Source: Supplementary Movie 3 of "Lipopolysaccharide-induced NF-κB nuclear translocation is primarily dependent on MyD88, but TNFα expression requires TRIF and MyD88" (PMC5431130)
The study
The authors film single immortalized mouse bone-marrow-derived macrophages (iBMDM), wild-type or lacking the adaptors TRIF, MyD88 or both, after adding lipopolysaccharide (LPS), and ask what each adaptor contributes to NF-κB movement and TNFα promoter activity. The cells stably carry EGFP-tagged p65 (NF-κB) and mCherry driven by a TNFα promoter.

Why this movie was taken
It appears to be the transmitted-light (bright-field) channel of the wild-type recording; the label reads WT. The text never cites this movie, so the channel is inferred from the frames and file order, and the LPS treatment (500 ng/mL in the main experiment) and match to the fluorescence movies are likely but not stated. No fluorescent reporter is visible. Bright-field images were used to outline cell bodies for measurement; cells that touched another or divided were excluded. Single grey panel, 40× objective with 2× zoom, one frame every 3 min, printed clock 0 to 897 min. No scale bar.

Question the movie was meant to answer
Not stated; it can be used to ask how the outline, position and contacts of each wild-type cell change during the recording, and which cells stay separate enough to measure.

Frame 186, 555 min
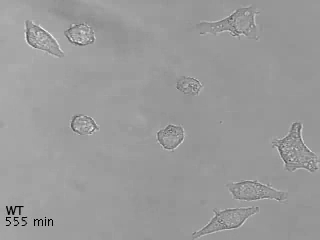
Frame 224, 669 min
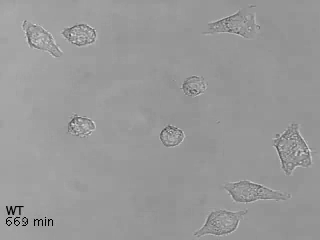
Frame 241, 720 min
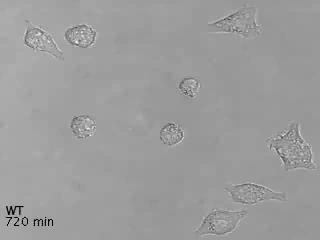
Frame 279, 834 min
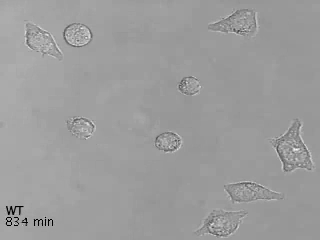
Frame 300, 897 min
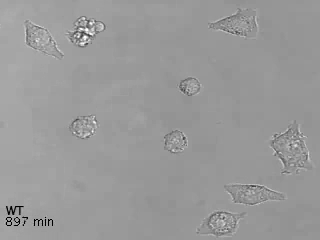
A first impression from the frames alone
The cell smooths into a mitosis-like disc, holds it for nearly two hours, then breaks into blebs without dividing. Frames: the edge is beaded and ruffled at 768 min, a smooth disc is present at 792, 819, 834, 843 and 870 min, and a refractile cluster of lobes is present at 897 min. The notes place smoothing at 771 min and break-up at 882 min, with nuclear disappearance in the companion p65 film. Established: mitotic cells round up and suppress ruffling, and prolonged mitosis can end in apoptosis. Inference: this wild-type cell dies in mitosis about 13-15 h into the recording. It is the only apparent mitotic entry in the field. Light stress, LPS-linked death sensitivity and a pre-existing chromosome fault all remain possible. One cell cannot separate them.

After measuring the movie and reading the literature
One macrophage seems to die during cell division
In one LPS-treated wild-type macrophage out of about eight in the field, the cell rounded up, lost its visible nuclear outline for about 111 minutes without dividing, and then burst into apoptosis-like blebs; two clean divisions in companion films took 36-42 minutes.

The limits come first. This is one cell of about eight in one wild-type field, there is no DNA or death marker, and no film lacks LPS or laser light. The cause is therefore untested.

The observation itself is real. The right-hand cell of the upper-left pair is beaded at 768 min, first smooths at 771 min, keeps an edge protrusion for about 15 min, and is a steady disc from about 790 min. At 882 min it breaks abruptly into refractile lobes, undivided, and the film ends 15 min later. Outline circularity goes from 0.79 to 0.92 and back to 0.73; the neighbour is unaffected and there is no splice or drift that could mimic it.

The p65 film adds independent evidence of a mitotic state. The dark nucleus fills in over a few frames and its outline is gone at 771 min, the frame of first smoothing. The hole-to-cell ratio, 0.09-0.28 before, stays at 0.69-0.92 until break-up, while four neighbours with measurable nuclei keep theirs. Averaged images from 777 to 798 min look like a bar of exclusion, as a metaphase plate would give. A direct test confirmed an excluded zone, but a round patch fits as well as a bar and interphase nuclei give similar axes, so a plate is suggested, not shown. EGFP stays in the lobes, which favours apoptosis over lysis.

Companion films give a scale. A TRIF-null cell passes through the same smoothing and divides after 36-39 min, a double-null cell after 42 min. The 111 min here is thus about threefold long, against only two timed divisions, neither wild-type. No independent field gives a clean repeat. A MyD88-null cell cut by the frame edge stays round for 100-105 min and then becomes lobed; another rounds and re-spreads with no division resolved.

The best reading is a prolonged mitosis ending in apoptosis-like death, about 80% likely; interphase rounding with a leaky nucleus is the main rival. Death during mitotic arrest is well known, but the arrests studied last 12-30 h, so the speed here is unexplained. Blue light lengthens mitosis, more in late entrants, though without killing RPE1 cells; this recording used 488 nm light every 3 min for 15 h.

The source paper does not report the event: dividing cells were excluded, and Figures 1-3 and S2 do not plot it. What remains new is one probable instance in an LPS-treated macrophage line.

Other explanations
1. Interphase rounding then apoptosis with early nuclear-envelope leakage: for, no DNA marker, death only 111 min later, plate test inconclusive; against, sudden outline smoothing like that of cells that go on to divide, and rounded neighbours keep the nuclear hole. About 14%.
2. p65 re-entering an intact nucleus: against, change within 1-3 frames together with shape, lasting 111 min. About 3%.
3. Lytic death: against, discrete lobes with EGFP retained for 15 min. About 3%; later lysis is unseen.
4. Violent mitotic exit with survival: the film stops 15 min after break-up, so this overlaps with the main reading; about 5-10% that the cell is not dying. Lobed clusters in an MKO and a DKO field persist long.
5. Focus, drift or splice artefact: excluded by the steady neighbour, the second channel and a check. Under 1%.
6. LPS or TLR4 as cause (cuts across the above): untested; about 5%.

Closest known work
Nearest opened: PMC10620154. Same: 488 nm light, 3-min interval over many hours, prolonged mitosis, worse for late entrants. Differs: human RPE1 cells, stronger 3D illumination, H2B marker, and no death even in the high-light condition.
PMC3006339 (passages opened): death and slippage compete during mitotic arrest. Same: death without division. Differs: Kinesin-5-inhibited cancer lines, arrests of 12-30 h with death blocked.
PMC4868679, PMC6120658 (abstracts only): Mcl-1 loss as a death timer in prolonged mitosis.
PMC8718804 (abstract only): blue light and motility in PC3 cells.
Left as new: only one probable instance in an LPS-treated immortalised mouse macrophage. No paper on this was found in checks, a limited title/abstract search.

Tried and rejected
Plate-shape test: did not separate bar from patch, and interphase nuclei gave similar axes, so a metaphase plate is not claimed as shown. Hole metric invalid on three dim or fragmented cells. Outline segmentation fails in frames 259-264. MKO edge cell round from about 168-171 and lobed by 204-206: cropped, not counted. Second MKO edge cell rounds at about 270-282 and re-elongates by 297-300 with no division resolved: long round phase without death, which speaks against a fixed fate. DKO bursting cell at frame 138 has no clear long mitosis before it. A TKO cell already round at 0 min is two cells by frame 16: censored. A second DKO division at 274-275 starts from a gradual rounding and cannot be timed. mCherry too weak late on.

